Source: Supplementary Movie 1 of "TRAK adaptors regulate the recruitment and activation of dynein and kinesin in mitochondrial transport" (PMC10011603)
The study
The authors use purified proteins, outside cells, to study how the mitochondrial adaptors TRAK1 and TRAK2 work with the microtubule motors dynein-dynactin and kinesin-1. Single fluorescent molecules are imaged by TIRF microscopy on microtubules fixed to a glass surface.

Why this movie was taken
It compares TRAK fragments mixed with dynein and dynactin. Only TRAK carries dye (LD555 according to the movie legend), so bright spots report TRAK; dynein and dynactin are unlabelled, and the microtubules are not shown in a separate colour. Six labelled panels: left column TRAK1, right column TRAK2; top row fragment 1-360 (has the CC1 box, lacks the Spindly motif), middle row fragment 1-400 (has both), bottom row 1-400 plus Lis1 (1 µM), a dynein regulatory protein. Images were acquired at 250 ms per frame; the clock starts at 0.0 s. Scale bar 5 µm. The left column is black in the last frame.

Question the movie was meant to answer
How do the TRAK spots behave on microtubules with dynein-dynactin, and does this differ with fragment length, between TRAK1 and TRAK2, or with Lis1?

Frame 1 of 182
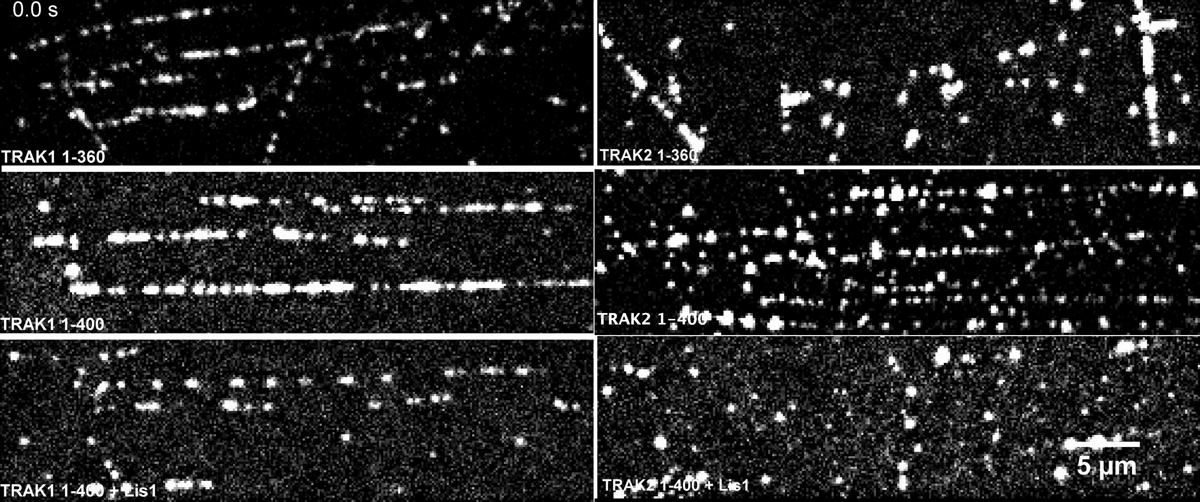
TRAK1 and TRAK2 are coiled-coil adaptors that, in cells, link mitochondria to microtubule motors through Miro on the outer membrane. Dynein alone is a poorly processive motor; in other work, activating adaptors lie along dynactin and lock dynein to it, producing a complex that walks long distances toward the microtubule minus end. Adaptors make this contact through elements including the CC1 box, which binds dynein light intermediate chain, and the Spindly motif, which binds dynactin's pointed end. The 1-360 fragments therefore test whether TRAK can manage without the Spindly site. Lis1, known to open autoinhibited dynein, tests whether releasing the motor helps assembly or movement.

At the start, TRAK is already bound in most panels: its spots line up in rows that trace the unseen microtubules, most crowded with TRAK1 1-400 and plain in TRAK1 1-360 too, so alignment does not require the Spindly motif. TRAK2 1-360 decorates a few filaments among scattered spots, probably partly molecules stuck to glass; TRAK2 1-400 forms clearer rows, while with Lis1 its spots look mostly scattered. Binding is not transport: TRAK may hold the lattice directly or through dynein-dynactin, and only displacement over time will reveal working motor complexes.

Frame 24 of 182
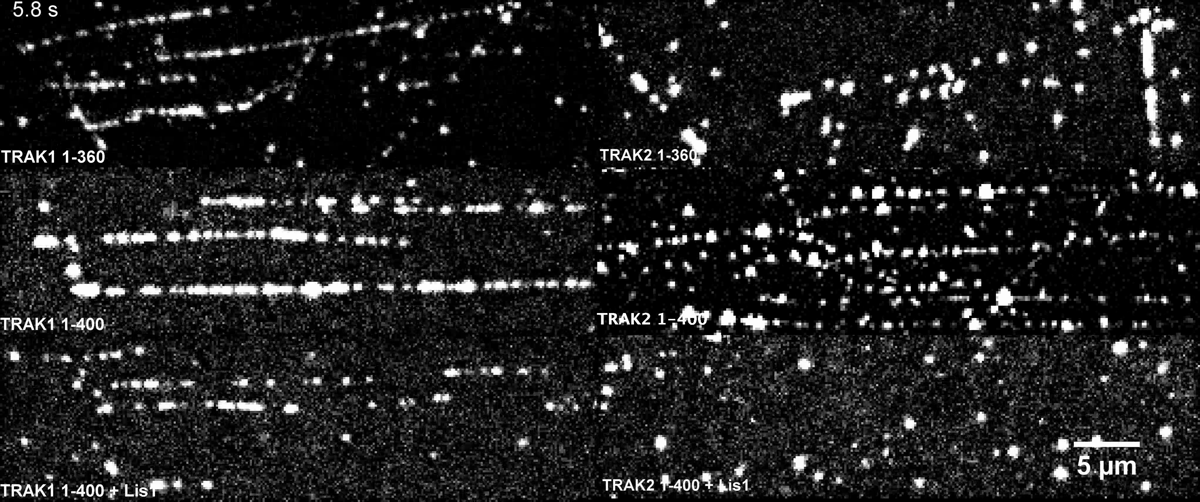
TRAK is being carried along microtubules from the first seconds, and every panel that shows it contains a 1-400 fragment. In TRAK1 1-400 with Lis1, several spots on the upper long row travel one behind another toward its left end at roughly 1.2-1.7 µm/s, and from 2 s another runs the same way on the row below. In TRAK2 1-400 a bright spot covers about 6 µm at 1.1 µm/s, passing spots that stay put. With Lis1, TRAK2 spots run at 1.1-1.3 µm/s on two sparsely marked microtubules, in opposite directions, so their lone, scattered look hides real tracks. Steady one-way movement at this speed fits walking dynein-dynactin-TRAK complexes, and would make each direction that filament's minus end, although polarity is unmarked.

TRAK1 1-400 is so crowded that most spots merge, but one on the lowest filament runs away from the bright spot that persists at the left end, so that end spot is probably not cargo piled up by dynein. TRAK1 1-360 and TRAK2 1-360 exchange or jitter on their filaments without a traceable run. Binding therefore survives without the Spindly motif, while transport is not seen there.

At about 4.5 s a very bright TRAK2 1-400 assembly lands on a lower row.

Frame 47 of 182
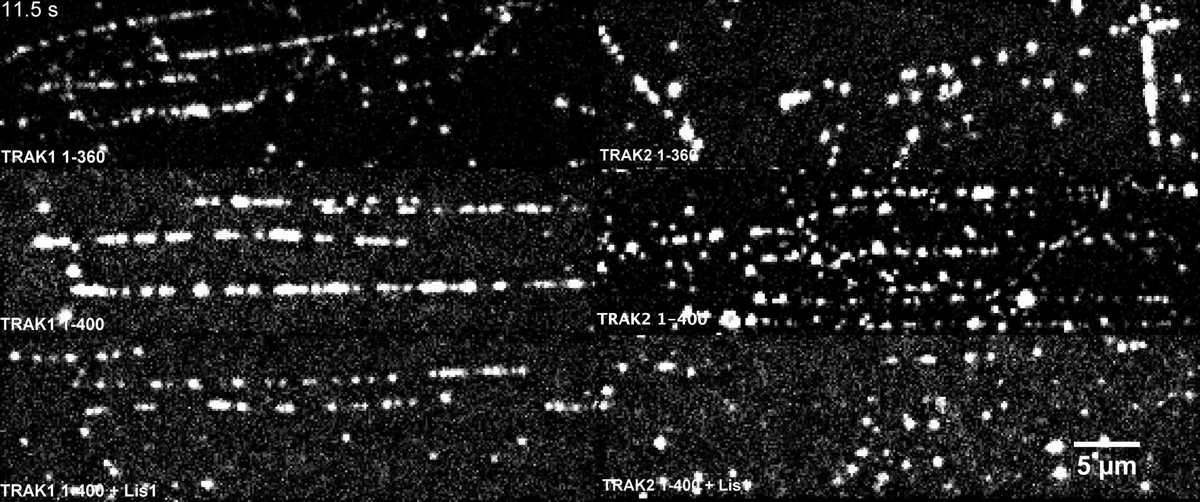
Transport continues in all the 1-400 panels. In TRAK2 1-400 the bright spot already running advances another 3 µm or so at about 1 µm/s and is lost near 9 s where filaments meet. The larger assembly that landed on a lower row also moves, but slowly: it covers about 1.5 µm in 5.75 s while dimmer spots on the same filament run the same way at about 1.3 µm/s. Both probably carry dynein. The assembly holds many TRAK molecules and perhaps several motors, some not engaged productively, which could slow it.

TRAK1 1-400 now shows runs despite its crowding: one spot covers about 4 µm on the lowest filament at 0.6 µm/s, and another about 2.5 µm on the upper filament in the opposite direction. With Lis1, a TRAK1 spot has kept about 1.3 µm/s for more than 10 µm and reaches the sharp bend at the end of its row.

TRAK2 with Lis1 has two spots running one way on its lower microtubule and others the opposite way on its upper one. The extra spots that appear there, some in short rows, mostly wander or hold still, and hazy smears look like TRAK from solution near the surface. Most TRAK2 1-360 clusters stay fixed; one spot creeps back without a sustained run.

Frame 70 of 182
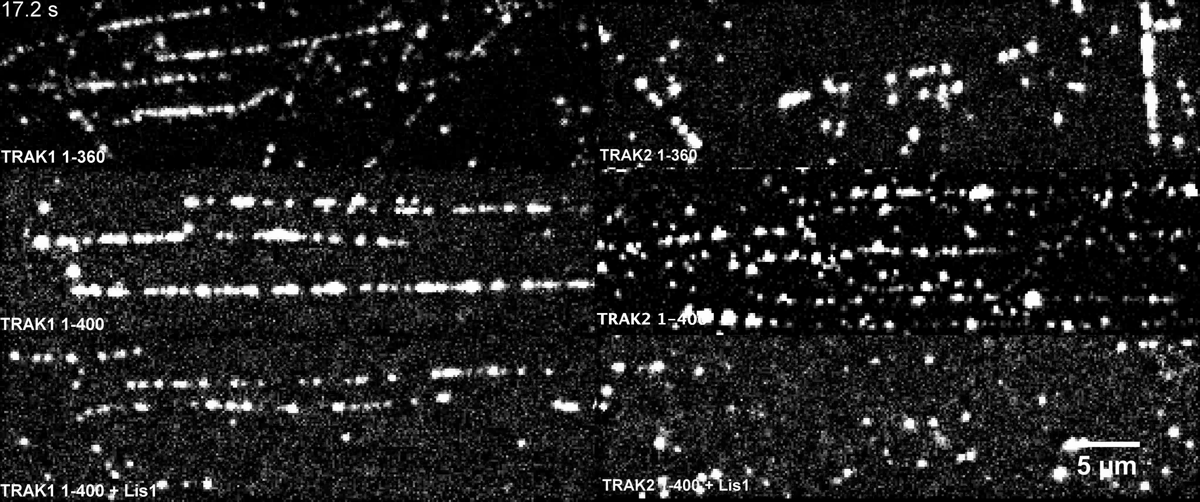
A TRAK1 1-400 complex with Lis1 keeps walking round a sharply bent microtubule. It leaves the lower row, takes the bend and follows the descending segment at about 1.3 µm/s without a long pause, so this curved line of spots is one track continuous with the row. A motor that can sidestep between protofilaments, as dynein does in other work, could pass such a bend, though the frames show only that it gets through.

TRAK2 1-400 mixes motion at very different rates. The brightest cluster almost stops, creeping about 0.4 µm in nearly 6 s, while dim spots on the same filament still run past at 1 µm/s or more. The changing pattern of dim spots is therefore partly transport, not only binding and release. TRAK2 with Lis1 has two long runs still under way on its lower microtubule, one of them already past 17 µm at about 1.1 µm/s, and from 14.5 s a new spot sets off the other way on the upper one.

TRAK1 1-400 stays heavily loaded; a gap on its lowest filament opens and refills. TRAK1 1-360 redistributes along its tracks. TRAK2 1-360 behaves differently from the runners: one spot drifts a micrometre or more along a short row and then comes back, as diffusion would.

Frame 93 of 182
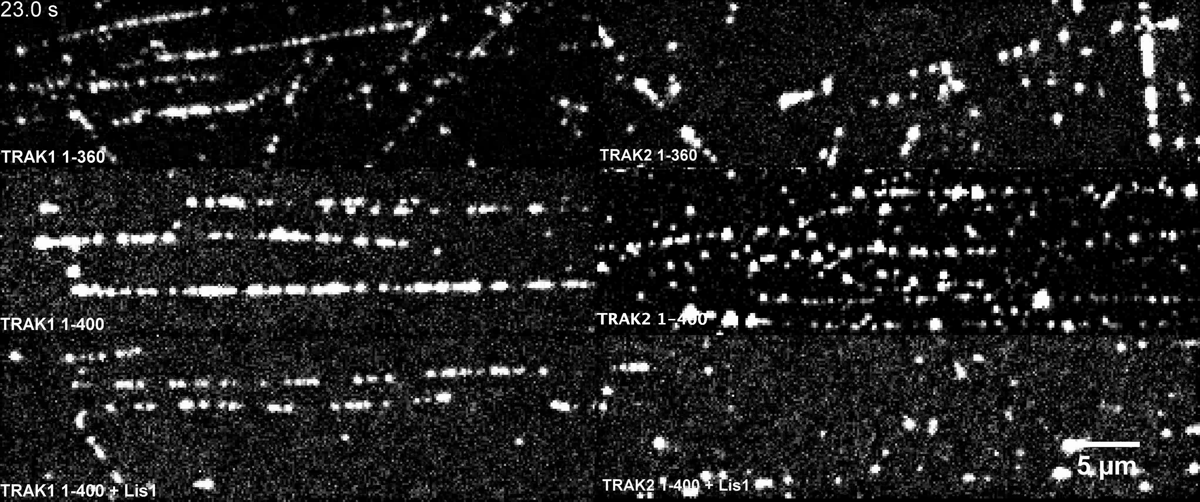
Directed transport is plentiful in this interval. The TRAK1 1-400 runner with Lis1 finishes its journey at about 19 s: after some 23 µm along row, bend and descending segment it reaches a bright spot at the far end of the filament, which then brightens by about half. This is the arrival expected if dynein carries TRAK to the minus end and leaves it there. The descending segment, sparse at the start, refills with spots by 23 s, so a microtubule that already carried TRAK is being reloaded. Its loading has fluctuated all along and is no sign that Lis1 speeds assembly.

TRAK2 1-400 shows switching between holding and walking. A bright spot on its lowest row, still until about 17 s, starts off and covers about 3 µm by 23 s at 0.5 µm/s, opposite to runs on the row above. From about 20 s another assembly leaves its site on the top row in that same direction. A faint oblique filament beside the bright cluster shows briefly and fades, fitting brief occupancy or bending.

TRAK2 with Lis1 keeps two runners on its lower microtubule and one the other way on the upper at about 1.2 µm/s. TRAK1 1-400 reshuffles its gaps. Both 1-360 panels gain spots on some filaments without directed runs.

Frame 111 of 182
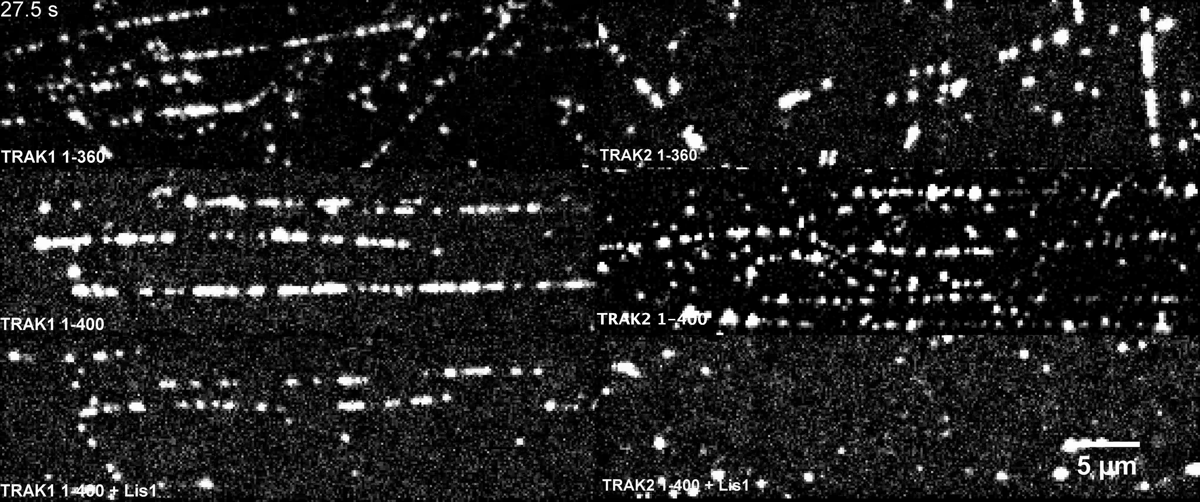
The large TRAK2 1-400 assembly moves before it lets go. It pulls forward about 0.7 µm along its filament from 23 s, in the direction it has crept since landing, and is gone by 25.2 s. A cluster drawn along by motors and then detaching explains this better than bleaching, since many dyes would have to fail together; nothing visible runs on from the site. On the top row the other bright assembly keeps walking, and on the lowest row the bright spot that left its site continues the same way at about 0.4 µm/s. Where filaments meet, faint TRAK2 spots form a curved track from about 24.5 s, either newly loaded or on a loose microtubule.

TRAK1 1-400 with Lis1 shows two bright bodies advancing several micrometres along the lower row toward the bend at about 0.8-1.3 µm/s, while a group on the upper row moves about 4 µm in the same direction. Much of what looked like shifting gaps is therefore traffic. The curved track thins as spots move on.

TRAK2 with Lis1 keeps its long run on the lower microtubule, with a second following, and from 25 s a new spot sets off on the upper one. TRAK1 1-400 alone stays densely loaded. TRAK1 1-360 marks its long oblique filament more continuously, with no run I can follow.

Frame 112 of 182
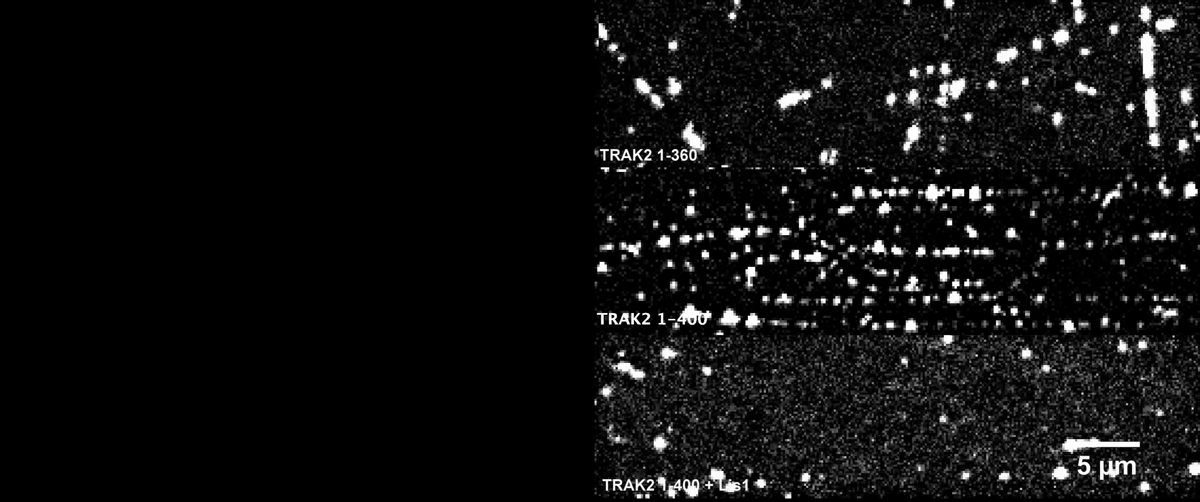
TRAK1 has not come off its microtubules. All three TRAK1 recordings end after 27.5 s, and their simultaneous blackout cannot be unbinding, since TRAK1 1-400 rows were still densely loaded one frame earlier and TRAK1 with Lis1 still occupied sparser rows. The TRAK1 evidence therefore closes with lasting occupancy for both fragments and no sign of depletion, with clear one-way runs for 1-400 with Lis1, a few readable ones on the crowded 1-400 filaments, and none that I could follow for 1-360. Any TRAK1-TRAK2 comparison holds only up to this point.

TRAK2 carries on essentially unchanged across this single 250 ms step. TRAK2 1-360 keeps its clusters and its heavily decorated steep filament, which fits long-lived binding. TRAK2 1-400 still fills several parallel rows, with only small changes among the dimmer spots where filaments meet. With Lis1, most TRAK2 spots stay put. A complex walking at about 1 µm/s would advance only about 0.25 µm in this time, so apparent stillness here does not rule out transport.

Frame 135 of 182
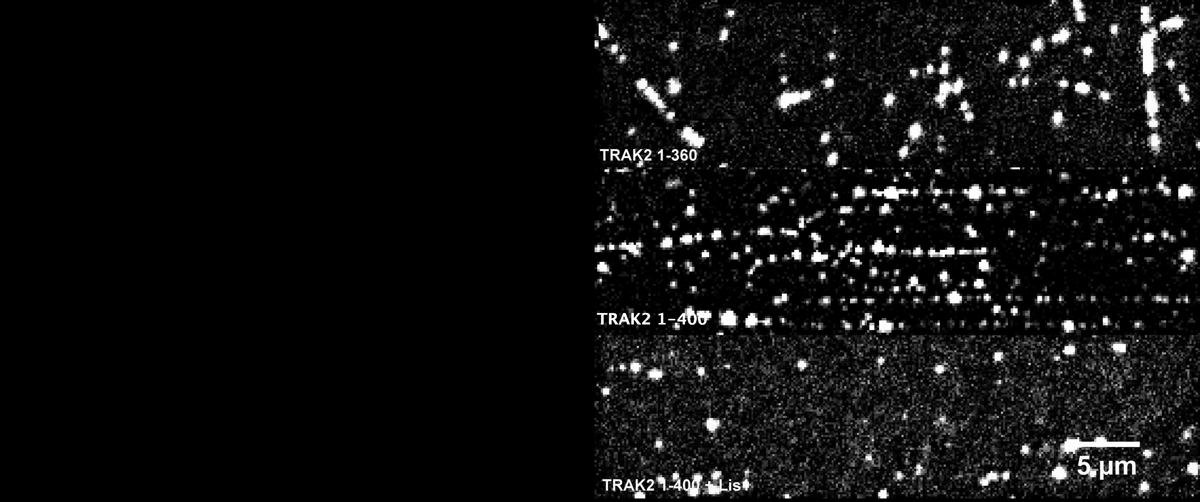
TRAK2 1-400 with Lis1 shows traffic on two microtubules running opposite ways. On the upper one a bright leading body splits at about 30 s: one part keeps near 1.2 µm/s and by 33.5 s reaches a spot that never moves, some 6-7 µm from where it began the interval, while the other lags at about 0.3 µm/s. A second runner behind them covers about 7 µm at 1.2 µm/s. On the lower microtubule one spot completes a very long run near 31 s and another crosses the panel the opposite way. Stationary neighbours rule out drift, and diffusion would not give such even steps, so these are probably dynein-dynactin-TRAK2 complexes, with the two microtubules lying in opposite polarity. The splitting body suggests that more than one complex can travel together. None of this shows that Lis1 increases transport.

TRAK2 1-400 alone also carries runners: a faint spot covers about 9 µm at 1.2 µm/s on a lower row, and on the top row a bright assembly advances about 3 µm in the opposite direction. Many bright spots there creep instead of being anchored. TRAK2 1-360 fills in one oblique row and thins in places along its steep filament, so molecules exchange or shift without any run I can follow.

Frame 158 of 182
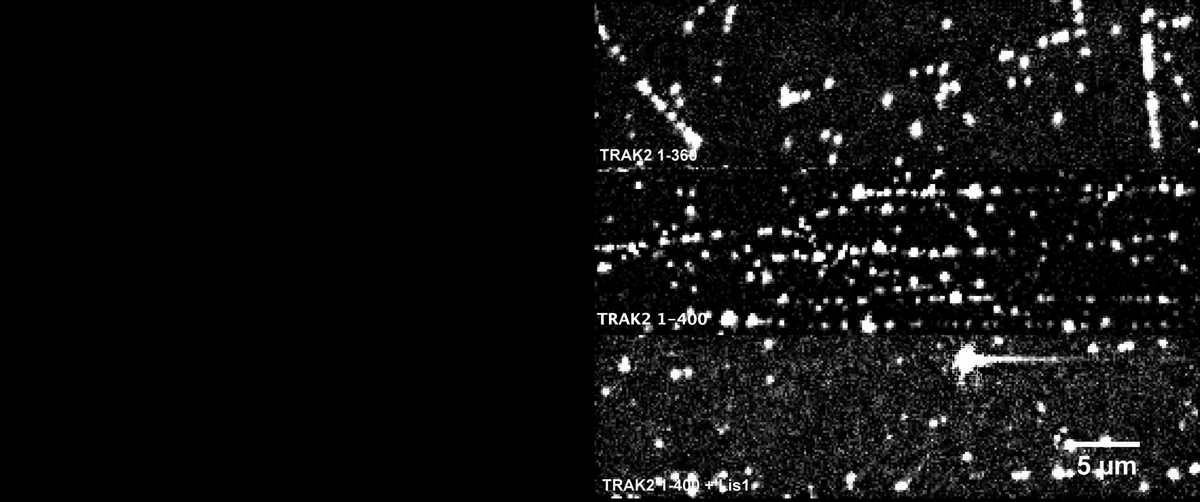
TRAK2 1-400 now shows delivery to the end of a microtubule. The bright assembly walking along the top row speeds up to about 0.7 µm/s, reaches the spot at the end of that row at about 36.5 s and stays there, roughly doubling its brightness. Runs on this row go the same way, so the end is probably the minus end and the assembly is TRAK brought there by dynein. Dimmer spots keep running on other rows, one at about 1.2 µm/s in the opposite direction.

With Lis1, a very bright body lands by about 34.3 s and stays put. Its abrupt arrival and intensity suggest a large dye-bearing aggregate from solution sticking to the glass, not a motor complex assembling; the straight tail is probably camera smear. The faster upper runner advances another 2.4 µm or so in 2 s, still near 1.2 µm/s, before I lose it against the glare. The laggard that split from the earlier leader has not stopped: it creeps on at about 0.3 µm/s and ends roughly 2 µm short of the fixed spot. On the lower microtubule another spot covers about 5 µm the other way.

TRAK2 1-360 keeps most clusters while the lower part of its steep filament becomes more continuously decorated, again occupancy without a traceable run.

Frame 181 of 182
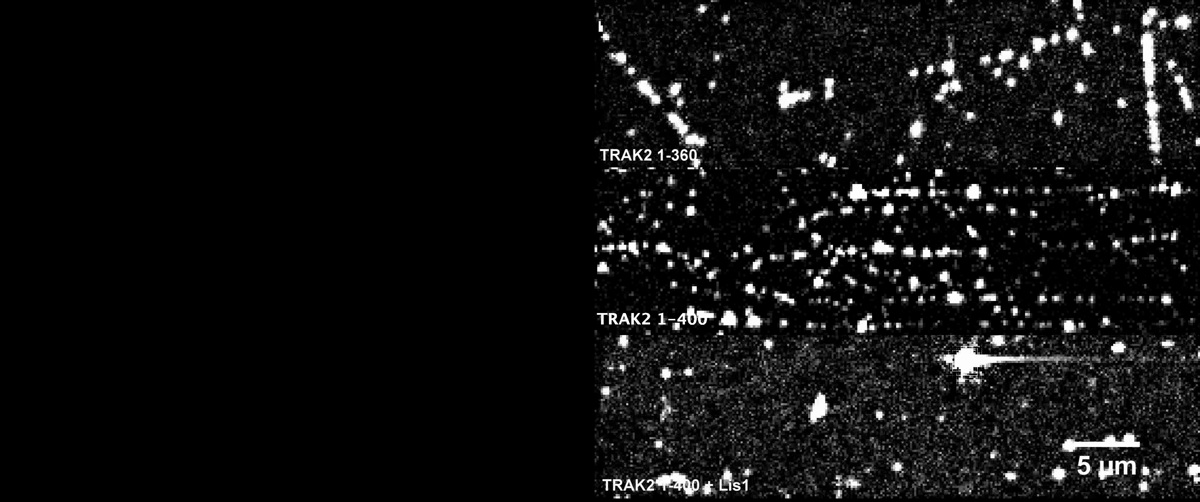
A TRAK2-loaded microtubule in the 1-400 panel probably swings away while its left part stays attached. Its row toward the filament junction is intact at about 43 s. By 44 s that stretch has emptied, and by 45 s a spotted track descends obliquely from the same left segment. Bending with TRAK aboard explains this better than simultaneous unbinding. Dynein complexes bridging filaments might pull it, but a slipped attachment or flow would suffice. Some apparent loading here is therefore filament movement. On the top row the assembly that reached the end stays there, still bright, so TRAK delivered to a filament end can remain for many seconds.

With Lis1, another TRAK2 spot advances about 4.5 µm in under 6 s toward the stuck aggregate, near 0.7-0.8 µm/s, slower than earlier runners. On the lower microtubule a spot runs about 5 µm the opposite way at a similar speed, and the laggard finally closes on the fixed spot. One of two paired spots shifts under 1 µm and then holds, too little to call a run. Bulky, shape-changing bodies appear only briefly, probably aggregates passing near the glass.

TRAK2 1-360 fills its rising oblique row and a short track beside the steep filament, again recruitment without a clear run.

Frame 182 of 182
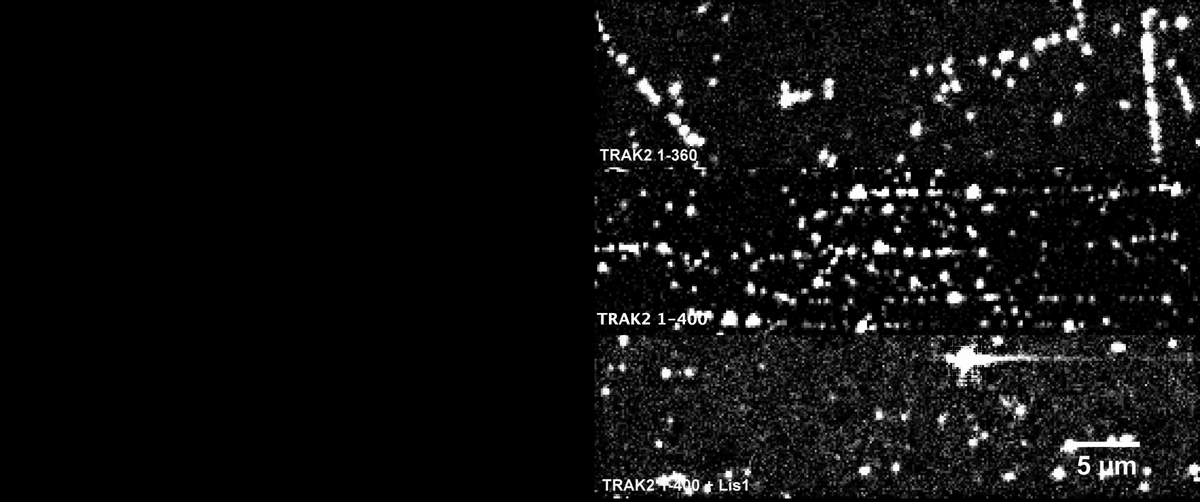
Large TRAK2 material comes and goes near the glass in the Lis1 panel too fast to be motor transport. The bulky body left of the stuck aggregate vanishes within 250 ms, while a loose group of spots appears together below and to the right of the aggregate. This fits an aggregate leaving the thin illuminated layer and other material entering it. If they were the same body, it would have crossed more than 10 µm in one step, possible for drifting material but far beyond dynein's reach. The small spots between them hold position.

TRAK2 1-400 keeps its bright spots and the oblique track left by the swung filament, with only dim spots changing; TRAK2 1-360 is essentially unchanged.

Overall, every fragment binds microtubules, but directed runs appear only with the 1-400 fragments: TRAK1 and TRAK2, with and without Lis1. Spots sharing a filament mostly run the same way, as one motor type would make them. Both 1-360 fragments stay put, exchange or wander, so the region holding the Spindly motif seems to be needed for transport and not for binding. Crowding hides most of the traffic on TRAK1 1-400, so run frequencies cannot be ranked by eye.

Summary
TRAK adaptors are thought to join dynein to dynactin and so turn a poorly processive motor into a long-range, minus-end-directed one; here only TRAK is visible. From 0 s, TRAK decorated unseen microtubules in most panels, with TRAK1 1-400 the most densely loaded. One-way runs were present from the first seconds in the 1-400 panels. TRAK1 with Lis1 ran at about 1.2-1.7 µm/s, one spot for some 23 µm round a sharp bend to the filament's end at 19 s. TRAK2 with Lis1 ran at about 0.8-1.3 µm/s on two microtubules in opposite directions, one run covering about 25 µm. TRAK2 1-400 carried dim runners at 1 µm/s or more and bright assemblies that mostly crept at 0.1-0.5 µm/s; one reached a filament end at 36.5 s and stayed. TRAK1 1-400 gave a few readable runs at about 0.5-0.9 µm/s. Both 1-360 fragments exchanged, held still or wandered. The TRAK1 recordings end after 27.5 s; an aggregate landed in the TRAK2 Lis1 panel near 34.3 s, and a TRAK2-loaded microtubule probably swung aside near 43-45 s.

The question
The movie answers the effect of fragment length fairly well. All six conditions bind, including 1-360, but sustained runs appear only with 1-400: TRAK1 (frames 7-47), TRAK1 with Lis1 (frames 1-111), TRAK2 (frames 1-182) and TRAK2 with Lis1 (frames 1-182). Spots sharing a filament mostly run the same way, as expected of one motor type. So residues 361-400, which hold the Spindly motif, seem needed for transport though not for binding. This fits other work in which the TRAK Spindly motif is required for dynein-dynactin association and the CC1 box for its activation (PMC13545989). Both isoforms support runs. Runs without Lis1 show that added Lis1 is not essential here. In cell extracts LIS1 made dynein-driven TRAK2 runs more frequent (PMC8319186), but whether it does so here is unresolved, because crowding hides traffic on TRAK1 1-400 and filament number and protein concentration may differ. Polarity is unmarked and no panel omits dynein, so dynein as the motor is inferred.

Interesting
Runs end in bright spots at filament ends. A TRAK2 1-400 assembly walked about 8 µm to the end of the top row and roughly doubled the signal there for the rest of the movie; a TRAK1 runner with Lis1 also reached an end spot, which brightened by about half. Dynein may leave TRAK at minus ends. The arrival is clear and the polarity a guess. Not all end spots arise this way, since runs on the lowest TRAK1 1-400 filament head away from its bright left end. Polarity-marked microtubules would test this.

Bright TRAK2 1-400 assemblies are mostly slower than dim spots on the same filaments, and some start after long pauses. Several TRAKs and motors sharing a load, with some holding still, could explain it. The difference in speed is clear, the cause open. Two-colour counting of TRAK and dynein would help.

A TRAK2 1-360 spot moves back and forth over about 1.5 µm between 7 and 24 s. Motor-independent TRAK2 diffusion is known from cell extracts (PMC8319186), so it may be sliding on the lattice without dynein. Confidence is moderate. Imaging 1-360 with no dynein-dynactin would settle it.

